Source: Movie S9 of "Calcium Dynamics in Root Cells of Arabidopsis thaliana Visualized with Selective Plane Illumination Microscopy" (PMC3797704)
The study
The authors build a light-sheet microscope (SPIM) that records two colour channels at once, and use it to image calcium in roots of living Arabidopsis seedlings, held vertically with the root in solution, given chemical stimuli.

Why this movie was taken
It is the 3D time-lapse test in the cytosolic sensor line. The 12-14 day-old seedling expresses the FRET calcium sensor Cameleon YC3.6 in the cytosol (NES-YC3.6). External ATP (0.1 mM final) is added to one corner of the imaging chamber. Colour shows the ratio of the cpVenus (FRET) to CFP signals; a higher ratio means more calcium. No colour scale is printed, so the exact colour-to-ratio mapping is not given. Single panel: a 3D reconstruction of a primary root tip inside a drawn box, with x, y, z axes. Stacks were typically about 10 planes, 5-10 µm apart, every 5-8 s; playback is 20 times real time. No clock or scale bar is printed, and the frame at which ATP is added is not stated.

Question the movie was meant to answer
Does the cytosolic calcium signal change across the root tip volume during ATP treatment, and if so where, when and how?

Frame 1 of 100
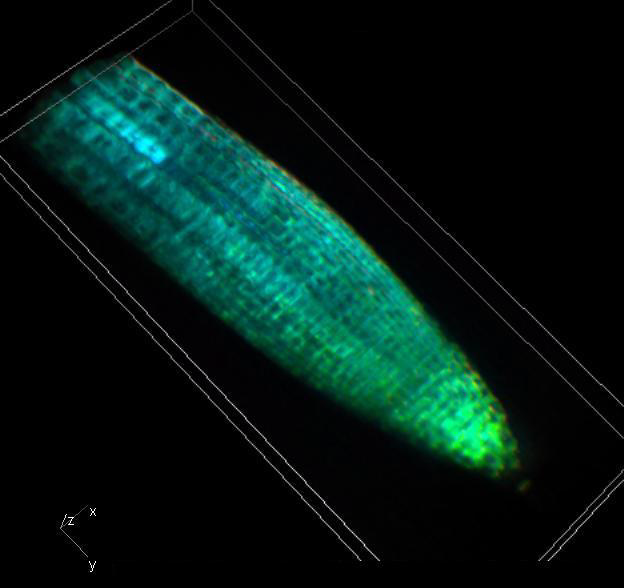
The Arabidopsis root tip is probably at rest here, its cells holding cytosolic calcium low, although the time of ATP addition is not stated. The cap and meristem form the tapered end, with small cells packed in files. Behind them the files of epidermis and cortex, wrapped around the central stele, run toward the elongation zone. NES-YC3.6 fills the cytosol and is kept out of the nucleus, so many cells show as bright rims around dark interiors, which are nuclei or, in older cells, vacuoles.

In resting plant cells generally, pumps and exchangers hold cytosolic calcium near 100 nM, far below the wall and vacuole. Extracellular ATP, a damage signal, binds the receptor DORN1/P2K1 and lets calcium in. The calcium bends the sensor, raising cpVenus/CFP. The experiment asks which cells respond first and whether the rise spreads.

The ratio is already graded: the cap and meristem differ from the older files, and if the scale runs conventionally, the tip sits higher. The tip's brightness, and that of one file farther back, may simply reflect more sensor or less cell volume taken up by vacuole. The extreme ratios along one flank are probably an edge artefact, since signal there is weak. No wave or isolated responding patch is evident.

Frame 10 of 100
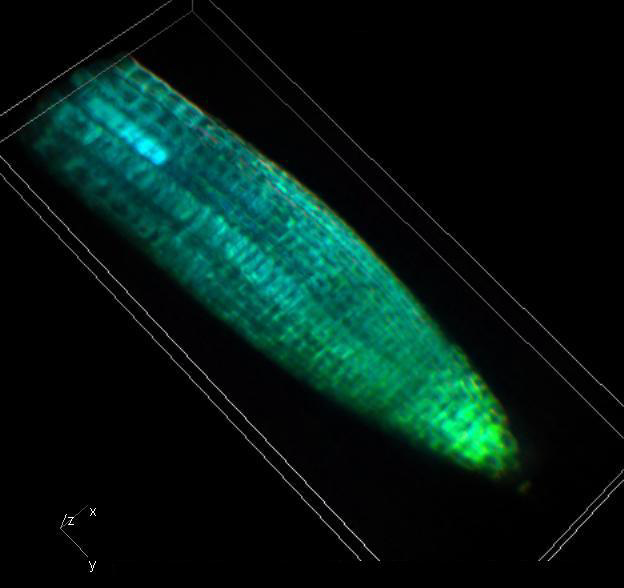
The root tip holds its cytosolic calcium steady through this interval, so the cells are most likely still at rest, with influx across the plasma membrane and from internal stores balanced by pumps and exchangers. The NES-YC3.6 ratio keeps the same gradient from cap and meristem to the older files, and its small fluctuations, including brief specks in the meristem and along the flank, do not build up or spread to neighbouring cells.

Most stacks are shown for two frames, so only five stack intervals, about 25-40 s at 5-8 s each, have passed. In other studies of roots, ATP raises calcium within seconds to tens of seconds of reaching the cells, so ATP has probably not been added yet or has not yet diffused from its corner of the chamber to the root.

This stability supports reading the tip-to-base difference and the bright older file as standing features of these cells rather than a response, and it gives a baseline against which a real rise should stand out.

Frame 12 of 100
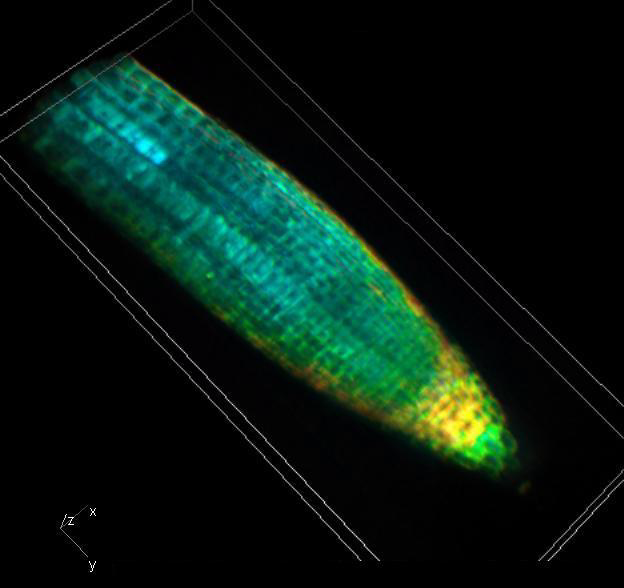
The root tip has begun its calcium response, most likely because ATP has now reached it. Within a single stack interval, roughly 5-8 s, the NES-YC3.6 ratio shifts sharply across the cap and youngest meristem, and along the outer cells of both flanks. The conventional scale makes this a rise. The root has not moved, and the shift far exceeds the earlier flicker. Adding solution can itself raise root-tip calcium by touch (PMC10286661), so part of the onset could be mechanical.

The outer cells, probably lateral root cap and epidermis, meet ATP first, so DORN1-dependent calcium entry could start there; other work also places the first response at the apex, mainly in lateral root cap and meristem (PMC6943698). The inner files and older cells barely change, which fits exposure or sensitivity limited to the surface and tip so far. The most distal cap cells also lag, so contact with the solution alone does not set the response; these ageing cells may respond less.

Both flanks respond, so ATP probably surrounds the tip. Cell-to-cell relay is possible, but one step between stacks cannot separate it from ATP diffusion. The flank edge signal, which I called an artefact, now widens into cells, so that added part is probably real.

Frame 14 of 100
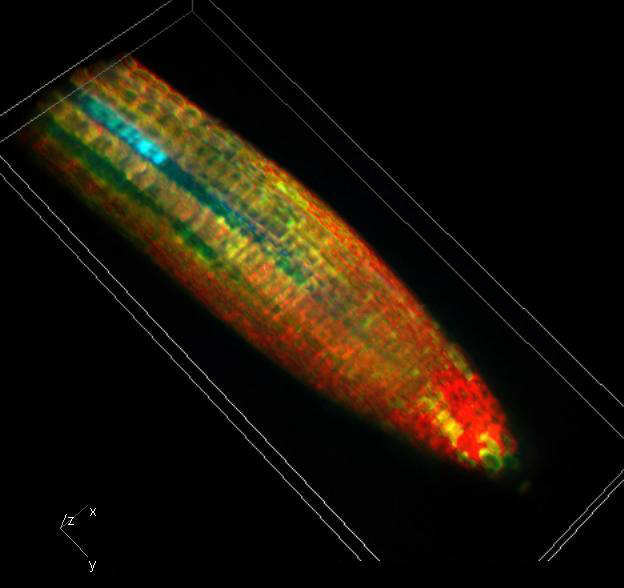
The calcium rise has swept through most of the root tip within one more stack interval, roughly 5-8 s. The NES-YC3.6 ratio is now highest in the cap and youngest meristem and along both flanks, and it has climbed well into the older files. That order, tip and flanks before older cells, fits either ATP arriving along the root or a signal relayed shootward; one step between stacks cannot separate them. In other work, ATP given only to the root apex can start a cell-to-cell calcium wave away from the tip (PMC10286661).

Not every cell joins. The bright older file keeps its low ratio, as does the line of cells continuing it tipward and, more weakly, a second file nearby, while the file between them responds strongly. Such sharp borders argue against free sideways spread of calcium and suggest file-specific sensitivity, perhaps hair versus non-hair epidermal fate, or a delay. A few cap cells also lag, including the most distal ones.

I earlier called the slow central files inner, but many may be surface cells facing us, so depth need not explain their delay.

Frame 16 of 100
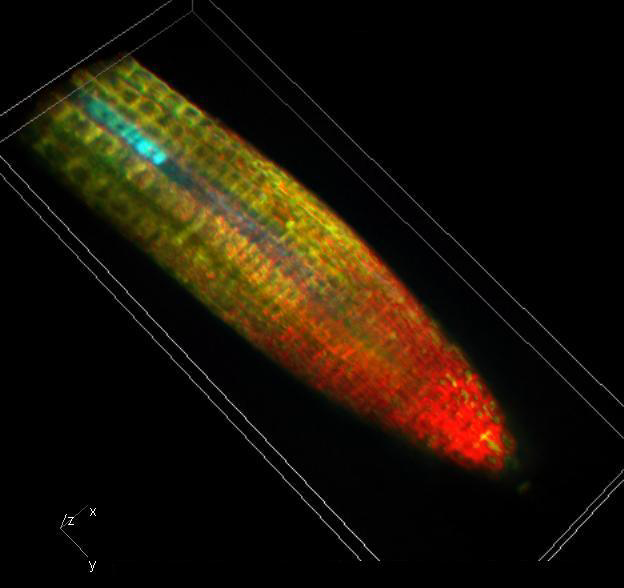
Many older outer cells are already bringing calcium back down while the cap and youngest meristem reach or hold their highest levels. Over one stack interval, roughly 5-8 s, the NES-YC3.6 ratio falls in the older cells along both flanks, while the late cells still rise: the lagging cap cells fill in, leaving only scattered low cells at the extreme tip, and the slow central line shifts upward.

If ATP is still present, the fall means efflux now exceeds influx. Plasma membrane and vacuolar calcium pumps and exchangers probably do this, as entry channels close or receptors desensitise; in other roots the pumps ACA8 and ACA10 help end the ATP signal (PMC6943698). The tip responded early yet stays high, so recovery time depends on cell type or age, not just response order. Its small, vacuole-poor cells may clear calcium more slowly, or entry may last longer there.

The second low file now blends with its neighbours, so most of what I suggested was file-specific sensitivity was probably delay. The bright older file shows at most a slight shift.

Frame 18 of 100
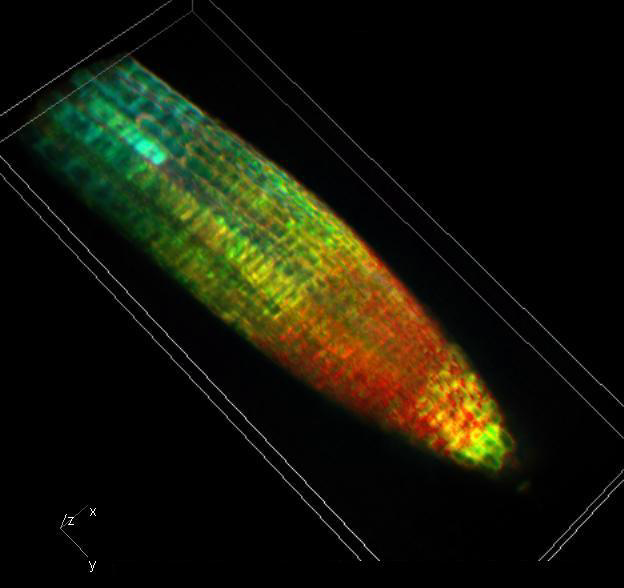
Calcium recovery now runs from both ends of the root tip, leaving the meristem behind the cap as the main zone still high. Over another stack interval, 5-8 s or so, the NES-YC3.6 ratio drops steeply in the older files and also falls in the cap, furthest in its most distal cells. Those cells were among the last to respond, so their calcium rise was brief and recovery does not simply follow response order. Cap and older cells probably restore calcium faster because their pumps and exchangers are more active or their entry channels close sooner. In the meristem, entry may persist, or ATP may linger between the tightly packed cells.

The cap's decline corrects my view of the tip as one slow-recovering unit. The bright older file also now shifts modestly upward while its neighbours fall, so it probably responds late and weakly. This opposite timing makes spillover of neighbouring signal an unlikely cause and points to a real difference in ATP access or sensitivity.

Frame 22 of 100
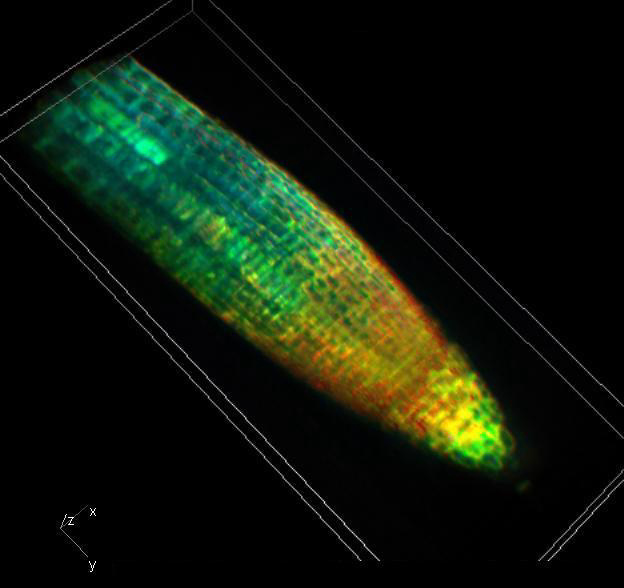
The meristem has joined the recovery, so nearly the whole root tip is now lowering its cytosolic calcium. Over two stack intervals, about 10-16 s, the NES-YC3.6 ratio falls behind the cap, the upper cap loses most of its remaining high cells, and the border of recovered tissue advances tipward. The meristem's recovery is only partial, and it remains well above its level before the response.

Older cells fall mostly in the first half of the interval and then level off, still short of their starting ratio. That would suit calcium-activated efflux, such as calmodulin-stimulated pumps, weakening as calcium drops, though some entry may also continue. The tipward order probably reflects each zone's own balance of entry and removal, since a travelling "off" signal is not needed.

The strongly responding file of short cells still lags its neighbours, with a few cells holding a higher ratio, so recovery is also partly file- or cell-specific. The bright older file keeps its small upward shift, which supports a late, weak response.

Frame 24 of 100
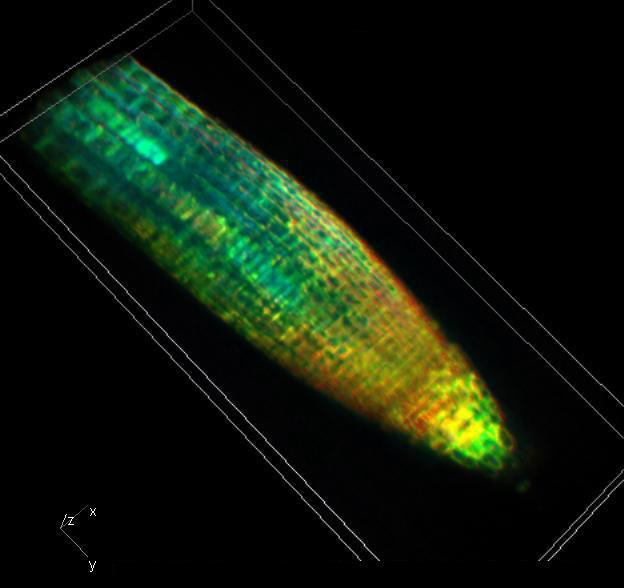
The root tip is no longer recovering uniformly. The central files keep low or falling calcium, while outer cells behind the meristem begin a modest second rise on both flanks. Over one stack interval, about 5-8 s, the NES-YC3.6 ratio climbs in cell rims just behind the meristem on one flank, in older outer cells on the other, and in the older part of the short-cell file. The rising zone therefore lies shootward of the meristem.

Renewed entry could come from reopened plasma membrane channels or store release, probably while ATP remains present. Other Arabidopsis root studies report two-phase ATP responses, the second phase sub-apical (PMC10286661), but a single step cannot yet separate that from a brief fluctuation.

The tipward part of the short-cell file falls clearly, so one file can recover near the tip while rising farther back. The bright older file keeps most of its small shift, so its late response lasts longer than its neighbours' first response. The meristem and cap decline only slightly.

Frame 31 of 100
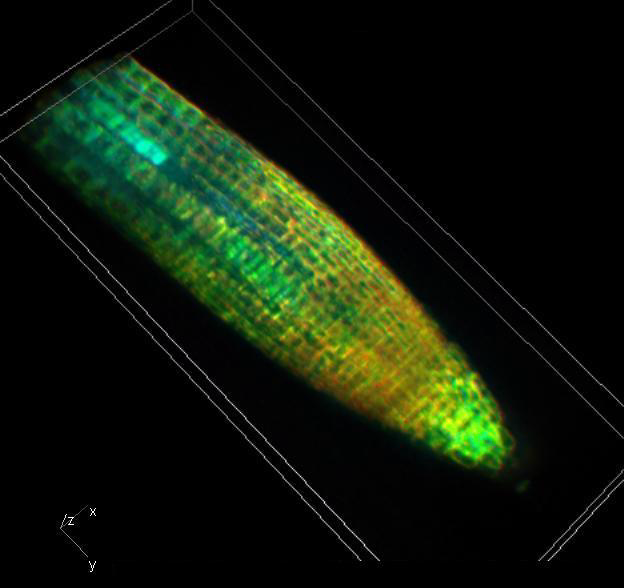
The outer files of both flanks sustain a second calcium rise, while the cap keeps recovering. Over three stack intervals, about 15-24 s, the NES-YC3.6 ratio climbs progressively in the cell rims of one flank, and the higher zone spreads into older, larger cells away from the tip. Older cells of the opposite flank reach a similar level sooner and have just begun to ease. This is too sustained for flicker, and it fits the sub-apical second phase of the ATP response reported elsewhere (PMC10286661).

The cap drops to a clearly lower ratio, most of it late, and the meristem holds or eases, so the second rise is not a general re-exposure of the tip. Older outer cells probably reopen entry channels or release stored calcium, and neighbours may relay the signal, though slow ATP diffusion remains possible. The different timing on the two sides suggests that each sets its own course within the same bath.

The tipward short-cell file also turns clearly upward, so it joins late. The older part of the central line does not join. The bright older file eases only slightly and stays above its starting ratio.

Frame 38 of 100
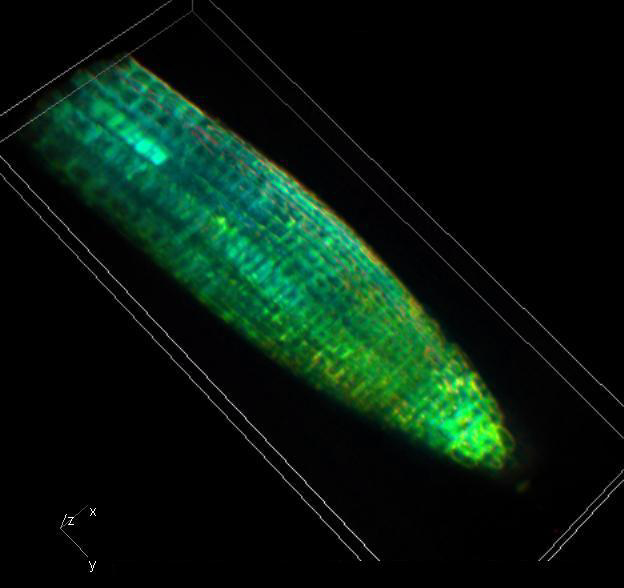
The root tip ends its second calcium rise and returns toward a resting pattern. Over four stack intervals, about 20-32 s, the NES-YC3.6 ratio falls steeply in the cap and in the older cells of both flanks, then progressively tipward along the flanks, and last in the meristem.

Pumps and exchangers again remove calcium faster than it enters, probably because channels close or receptors desensitise, although extracellular enzymes may also be degrading ATP. The flank cells that rose later recover before the meristem, so each zone seems to set its own response duration. Small, dividing cells may simply sustain entry longer: the meristem has held part of its first response until now, and only here does most of the remainder fall.

The short-cell file also drops, apart from a few cells, and the central line now blends with its neighbours as they come down to its level. The bright older file stays slightly raised throughout, so its weak response is also its slowest. Patches of meristem on the opposite flank stay slightly higher, so recovery there may be incomplete.

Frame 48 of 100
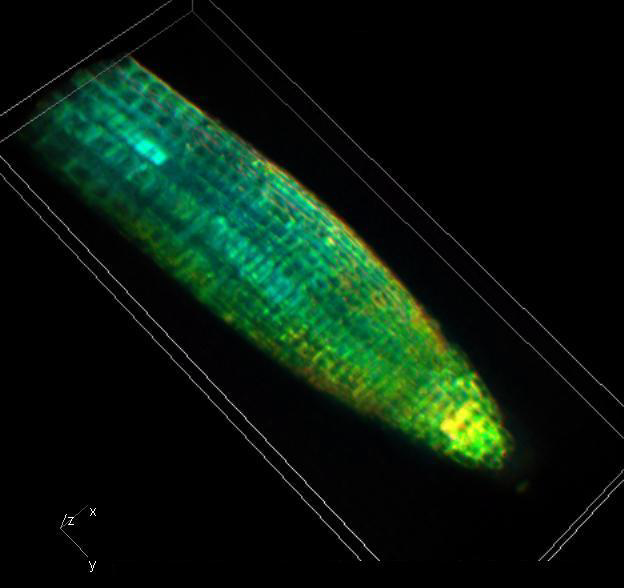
The root tip begins a new calcium response after first settling further towards rest. For most of the interval, which spans five stack intervals or about 25-40 s, the NES-YC3.6 ratio stays steady or falls: the last high cells of the short-cell file drop, and the meristem eases. Inner cap cells then start to rise one stack before the end. In the next stack, 5-8 s later, the ratio jumps in that inner cap cluster and climbs in the outer cells of both flanks, reaching into the older zone.

This abrupt onset at the tip and both surfaces, with the central files and bright older file barely changing, repeats the first response, about 1.5-2.5 min after it began, more than the slower second rise behind the meristem. It could be a second cycle driven by ATP still present, since ATP-treated root cells oscillate in other work, though usually out of step with one another (PMC6943698). Renewed ATP contact through mixing could also synchronise the cells; nothing here shows a further addition. The distal cap cells lag again, so that difference seems to belong to the cells. Any earlier receptor desensitisation must have been partial or reversible in the responding cells.

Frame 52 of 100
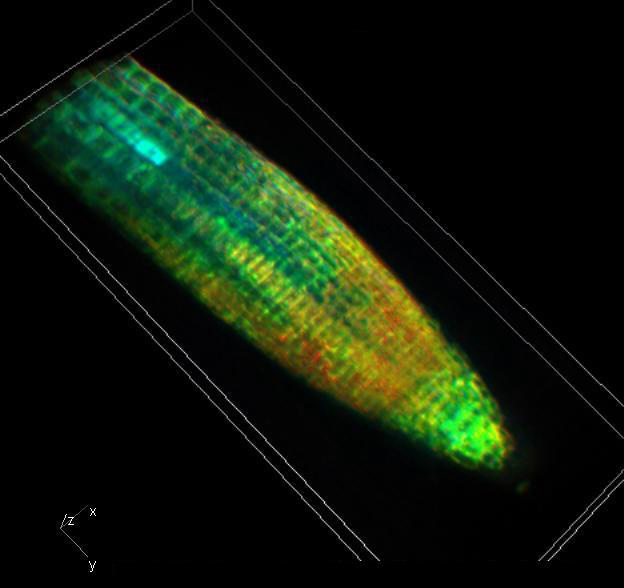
The second strong calcium response is now spreading from the flanks across the meristem while the cap already recovers. Over two stack intervals, about 10-16 s, the NES-YC3.6 ratio rises first along both flanks just behind the cap, then across the meristem between them, and last in the short-cell file, which joins steeply. Over the same time the inner cap cluster falls steadily, with only some outermost cap cells edging up late. Cap and meristem share the same bath, so loss of ATP cannot easily explain the cap's fall; its cells probably close entry channels or pump calcium out sooner.

The central line stays low beside the strongly responding short-cell file, as in the first response, and the bright older file hardly changes. I attributed the first contrast mostly to delay, but its recurrence suggests the delay is a stable property of those files, perhaps through receptor abundance or wall access. The inward spread could be ATP penetration or cell-to-cell relay.

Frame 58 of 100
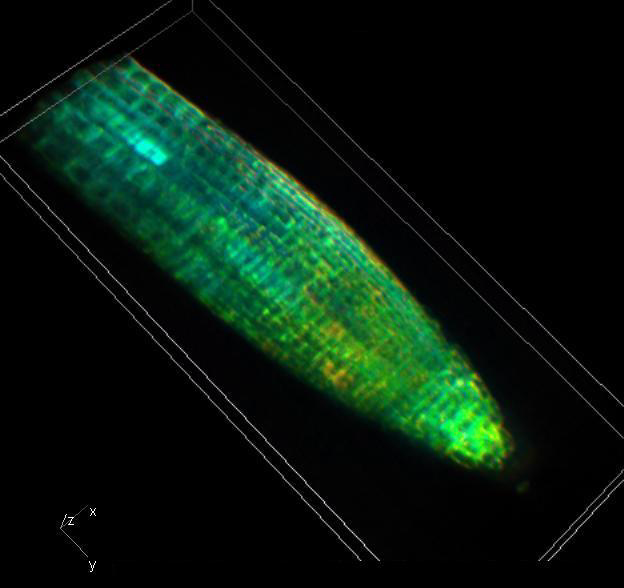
The second response is ending as a pulse that moves inward and then fades, over three stack intervals or about 15-24 s. The flank cells, the upper cap and the meristem border with the cap lower their calcium first, while the NES-YC3.6 ratio peaks briefly in the central meristem before falling there too, leaving only scattered high cells. Late-starting cells finish last, as if each runs a similar-length transient, with pumps and exchangers probably overtaking entry as channels close. Delayed ATP penetration or cell-to-cell relay could set the staggered start.

Older cells settle toward rest, and the short-cell file drops steeply to a low ratio instead of lagging as it did after the first response. The meristem also recovers much faster than before, perhaps because of partial receptor desensitisation, primed efflux or a smaller effective dose of ATP. The inner and distal cap, already lower, change little.

The tipward part of the central line rises slightly while the flanks fall, so my stable file difference there is again largely delay; its older part stays low.

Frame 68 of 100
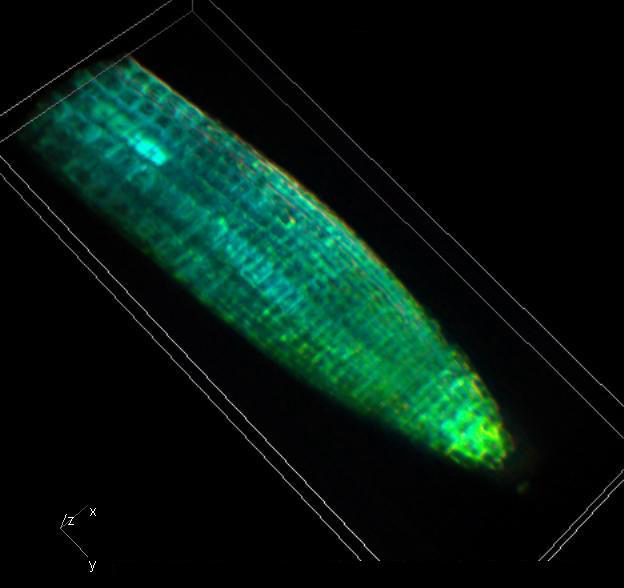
The root tip completes most of its second recovery and settles into a quiet, near-resting state, with removal by pumps and exchangers probably now almost balancing any remaining calcium entry. Over five stack intervals, about 25-40 s, the NES-YC3.6 ratio falls quickly in the last high cells of the central meristem, then only creeps down. That fast-then-slow decline again suits efflux weakening as calcium drops. Older and short-cell files are already low and change little.

A few outer cells along one flank briefly show a slightly higher ratio early on, but it fades without spreading. At a similar delay after the first response, a sustained rise was already under way in the outer files of both flanks, so the slow phase does not automatically follow the fast one. Partial receptor desensitisation, less releasable calcium or a smaller effective dose of ATP could explain its absence.

The meristem on the opposite flank again stays slightly higher, as it was before any response, so what I called incomplete recovery is probably partly a standing difference. The cap keeps its higher ratio, with only slight changes at its outer cells.

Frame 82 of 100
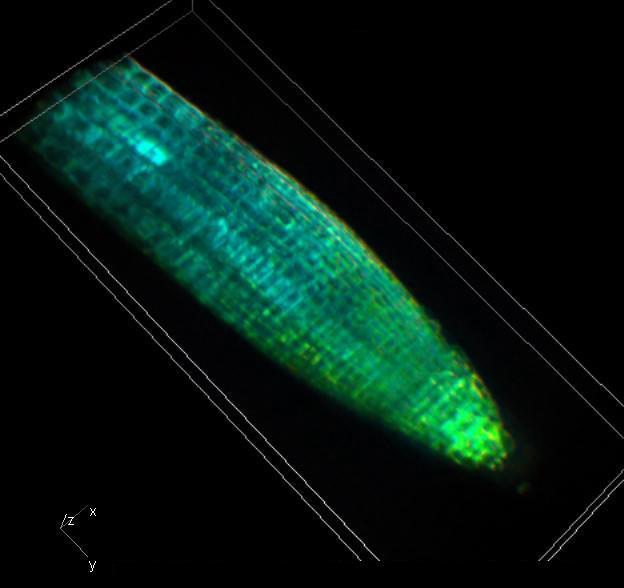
The root tip stays near rest, with efflux still slightly ahead of entry in most cells, until outer meristem cells begin to raise their calcium. Over seven stack intervals, about 35-56 s, the NES-YC3.6 ratio drifts down slightly in the older cells and central files. The second recovery therefore has a slow tail, as expected if pumps and exchangers work less hard at low calcium.

In the second half of the interval, outer meristem cells on the flank that has stayed slightly higher reach a higher ratio, in scattered cells that persist to the end. The opposite flank follows more faintly, and the central files do not. This probably reflects renewed entry or store release in surface cells with less reserve between entry and removal, although uneven exposure to the remaining ATP is possible.

The rise is weak and lacks the abrupt tip-and-both-flanks onset of the earlier responses, so it cannot yet be called a third one. The cap keeps its higher ratio, with only slight changes among its cells.

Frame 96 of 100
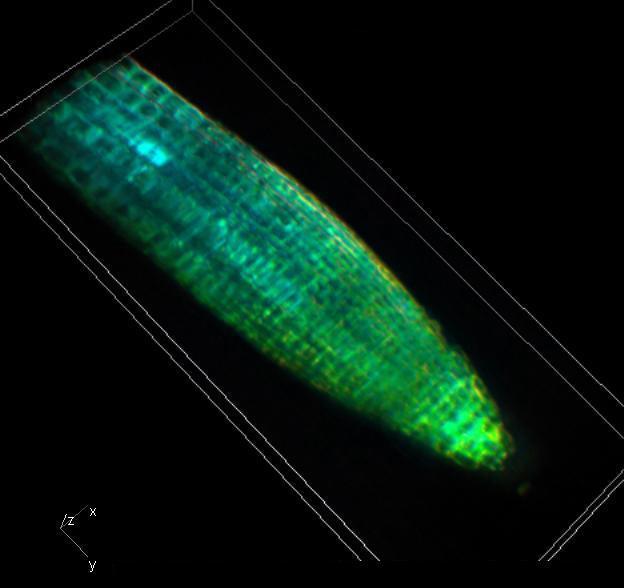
The root tip mounts a third, weaker calcium response, which is already easing in the cap and meristem as it reaches older outer cells. Over seven stack intervals, about 35-56 s, the NES-YC3.6 ratio first stays raised in scattered outer meristem cells, then climbs gradually along both flanks. Late on, a cluster of inner and upper cap cells flashes to a clearly higher ratio for about two to three stacks, 10-24 s. The inner cap peaks first, the meristem flanks one stack later, and both then fall, the inner cap most clearly, while the older outer cells edge upward.

The cap cluster, then flanks, then older cells is the order of the earlier strong responses, so this is probably a weaker repeat of the same process after a slow lead-in from the flanks. Renewed cycling of entry and removal while some ATP remains could produce it, with partial desensitisation making it smaller; residual ATP being mixed in or cell-to-cell relay could also contribute. The cap again recovers early, so quick shut-off seems to be its own property. The short-cell file and bright older file stay low, so this weaker response hardly recruits them.

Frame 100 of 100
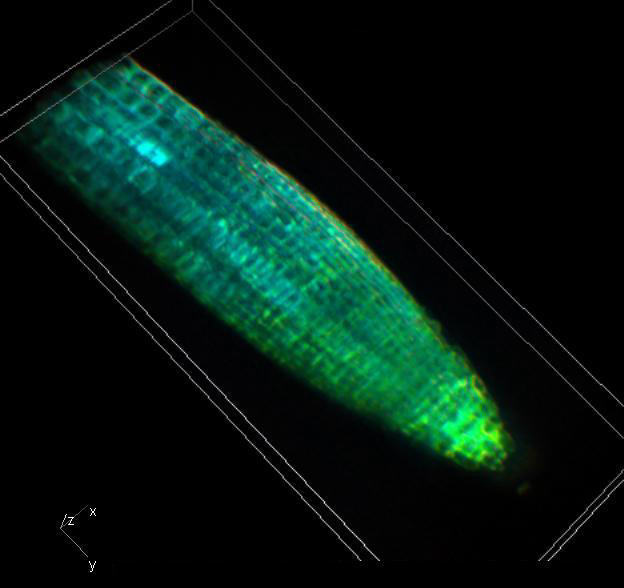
The root tip is shutting down its third response. Over two stack intervals, about 10-16 s, the NES-YC3.6 ratio falls steadily across the meristem. The scattered high cells fade in both flanks, first partly, then almost completely. Older outer cells on one flank hold their small rise a little longer and drop only at the end, so even this weak response finishes later away from the tip. The cap, which eased earlier, now changes little.

Pumps and exchangers probably outpace entry again, and near-simultaneous decline across the meristem needs no travelling signal. The flanks built slowly yet end quickly, so entry probably stops rather than tapering with diluting ATP, though ATP was not measured.

Across the movie, calcium rose in three main episodes, with a slower rise in the outer files of both flanks after the first. The first two began abruptly at the tip and flanks; the third built up slowly along the flanks before a brief cap rise and was weaker, consistent with partial desensitisation or a weaker stimulus. The tip ends near its starting gradient, though slightly above it in places. The short-cell file is low and the bright older file has almost returned after a long, weak shift, so the cells can still restore calcium.

